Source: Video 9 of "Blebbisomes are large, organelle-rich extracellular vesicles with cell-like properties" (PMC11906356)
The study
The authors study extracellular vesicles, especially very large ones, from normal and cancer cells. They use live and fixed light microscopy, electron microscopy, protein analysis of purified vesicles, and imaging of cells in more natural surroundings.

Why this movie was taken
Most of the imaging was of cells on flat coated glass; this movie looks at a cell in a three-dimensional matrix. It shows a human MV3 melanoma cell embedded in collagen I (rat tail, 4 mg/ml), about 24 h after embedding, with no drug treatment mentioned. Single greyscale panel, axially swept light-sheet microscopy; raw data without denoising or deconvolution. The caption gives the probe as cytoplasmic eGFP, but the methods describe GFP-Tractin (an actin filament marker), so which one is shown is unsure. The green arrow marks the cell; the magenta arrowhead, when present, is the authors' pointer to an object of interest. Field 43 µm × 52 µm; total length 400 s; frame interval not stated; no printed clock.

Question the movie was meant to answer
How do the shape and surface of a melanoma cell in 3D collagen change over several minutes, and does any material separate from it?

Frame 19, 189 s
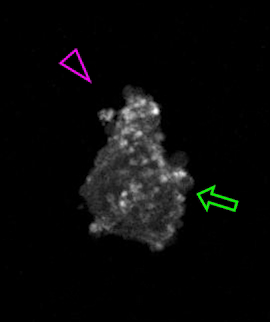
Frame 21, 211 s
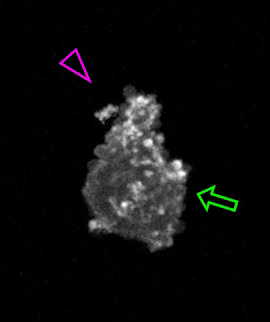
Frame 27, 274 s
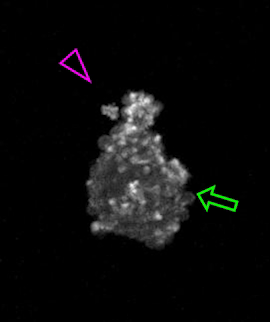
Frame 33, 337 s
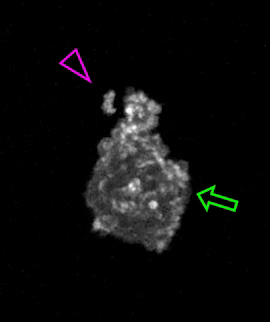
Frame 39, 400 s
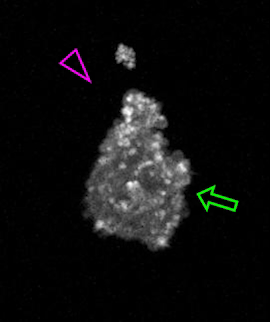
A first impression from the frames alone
Abrupt mobilisation: the fragment crosses about 8 µm of a dense collagen gel in about a minute. Seen: steps rise from roughly 1.5 µm per 21 s to about 3-4 µm, and the piece ends beyond the tip. Established: a simple Stokes-Einstein estimate for a sphere about 3 µm across in watery fluid gives displacements of a few µm in 21 s, so free Brownian motion alone could match the steps. Inference: what is puzzling is that a 3-5 µm object moves this freely in 4 mg/ml collagen. It may lie in a fluid space beside the cell, squeeze through by deforming, or be actively driven.

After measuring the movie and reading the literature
Freed melanoma fragment drifts away in collagen
In one film of one cell, a 3-4 µm piece shed by a melanoma cell in a collagen gel turns and drifts about 8 µm in three steps over a minute, no faster than thermal jostling in watery fluid would allow, though whether it lay in open fluid was not imaged.

This rests on 1 fragment from 1 cell in 1 movie. The tests that would decide the cause, inert beads, labelled collagen and a 3D track, cannot be run on this material.

Seen: a lobed piece about 3-4 µm across sits on the flank of the cell's knob, separates, and ends beyond the tip. The file contains 20 different images, each stored twice, about 20 s apart by the paper's labels. The 'abrupt' passage is three steps, 4.2, 3.2 and 2.8 µm, net 7.9 µm; the cell body moves at most 0.14 µm between images.

The suddenness does not hold up. Against the three preceding detached steps the rise gives p=0.045, or 0.11 after correcting for choosing the split. Against the period of contact it is clear (p=0.0002), as release alone would give. The path is no straighter than 24% of three-step random walks.

The speed is not surprising if the surroundings are watery. A sphere of radius 1.6-2.0 µm should move 3.0-4.0 µm per interval in the image plane and turn about one radian; the fragment does about this or less. Fluid three to four times thicker than water would make the last steps too large, so the passive account needs nearly free fluid.

Whether such space existed is untested. Published median pores are 6.8 µm at 3 g/l and 12.5 µm at 1.85 mg/ml; at 4 mg/ml they should be smaller, and 8 µm needs linked pores or a cavity. Cells may enlarge local pores, depending on type. The first reader's sense that the gel ought to block it is therefore weak, but not refuted.

Evidence against a purely passive account: dim blebs appear beside the fragment in frames 29 and 35, each ending the largest step of its set of three, while the strict detector finds left-flank blebs in only 3 of 20 images. The 35 step was mainly upward and the next two had no such bleb, so a nudge is possible but rests on two coincidences.

Active drive is unsupported: no dim bleb is found on the fragment in 5 images, though the detector finds them on the knob in all 5. Blebbisomes in three other movies move under 1 µm per image, none in collagen.

The paper's Fig. 7a shows the displaced piece but skips 340 s and does not measure its motion. Sticking, diffusing and hopping vesicles are known in gels at smaller scale. What is left is one ordinary-looking example.

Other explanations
(1) Bleb push or bleb-driven local flow contributing, followed by diffusion (about 18%). For: a dim bleb of 3.2-3.4 µm at the left flank in frame 35, overlapping 22% of the fragment's former footprint, at the largest step; a smaller one in frame 29, at the largest of the first three steps. The strict detector finds a left-flank bleb in only 3 of 20 images (19, 29, 35). Against: n=2 coincidences; the step at 35 is mainly upward, while the fragment lay to the left of the knob, and the next two steps (3.15, 2.77 µm) have no such bleb. (2) Flow in a cavity or gel gap (about 10%). For: net motion away from the cell. Against: direction changes between steps; no tracer, so not excluded. (3) Active motility or squeezing (about 4%). For: the paper calls blebbisomes motile independent of cells; outline changes. Against: no excess over thermal steps; no dim bleb patch on the fragment in 0 of 5 images, while the same detector finds them on the knob in 5 of 5 (radius-3 px test; blind to blebs under about 1 µm); vigorously blebbing blebbisomes elsewhere move under 1 µm per image. (4) Different object entering the imaged depth at frame 35 (about 2%): signal falls then more than doubles, but no second object is seen. (5) Drift or tracking artefact (about 1%): excluded by registration and thresholds.

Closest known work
Nearest event: PMC11906356 (source; passages and Fig. 7 opened), same fragment, motion not analysed. Nearest physics: PMC10938137 (opened, passages): vesicles in agarose stick, diffuse inside pores and hop between them; same kind of motion, but roughly 100 nm-scale synthetic vesicles and no cell. PMC6555844 (opened, passages): median pores 10.99 µm at 1.5 g/l and 6.78 µm at 3 g/l; no vesicles, mixed rat/bovine collagen. PMC6853323 (opened, passages): 12.5 µm pores in 1.85 mg/ml rat-tail collagen set at 37 C. PMC3181246 (opened, passages): LNCaP gels at 3 and 4 mg/ml gain larger pores, DU-145 gels do not. PMC12540046 (opened): suggests blebbing and environment may drive blebbisome motility; no gel measurement. PMC12905855 (opened, passages): review, nothing found on transport in collagen. PMC7674772 (opened, passages): collagen matrices are inhomogeneous. Left as new: only step sizes for one micrometre-scale shed fragment in collagen; ten searches of open papers found no such track.

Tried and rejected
Sudden acceleration after detachment: not significant once corrected (p=0.11). Directed motion: not significant (24%, 16%). Drift, threshold choice and duplicated images: checked; duplicates only halve the sample. Active drive by visible blebbing: 0 of 5 images show dim blebs on the fragment, rejected as unnecessary, not disproved. Bleb push: neither shown nor excluded (2 coincidences). Tests that cannot be run: bead control, labelled collagen, 3D track, repeat in a second gel. Limits: DIC segmentations in a check are coarse (areas unreliable).

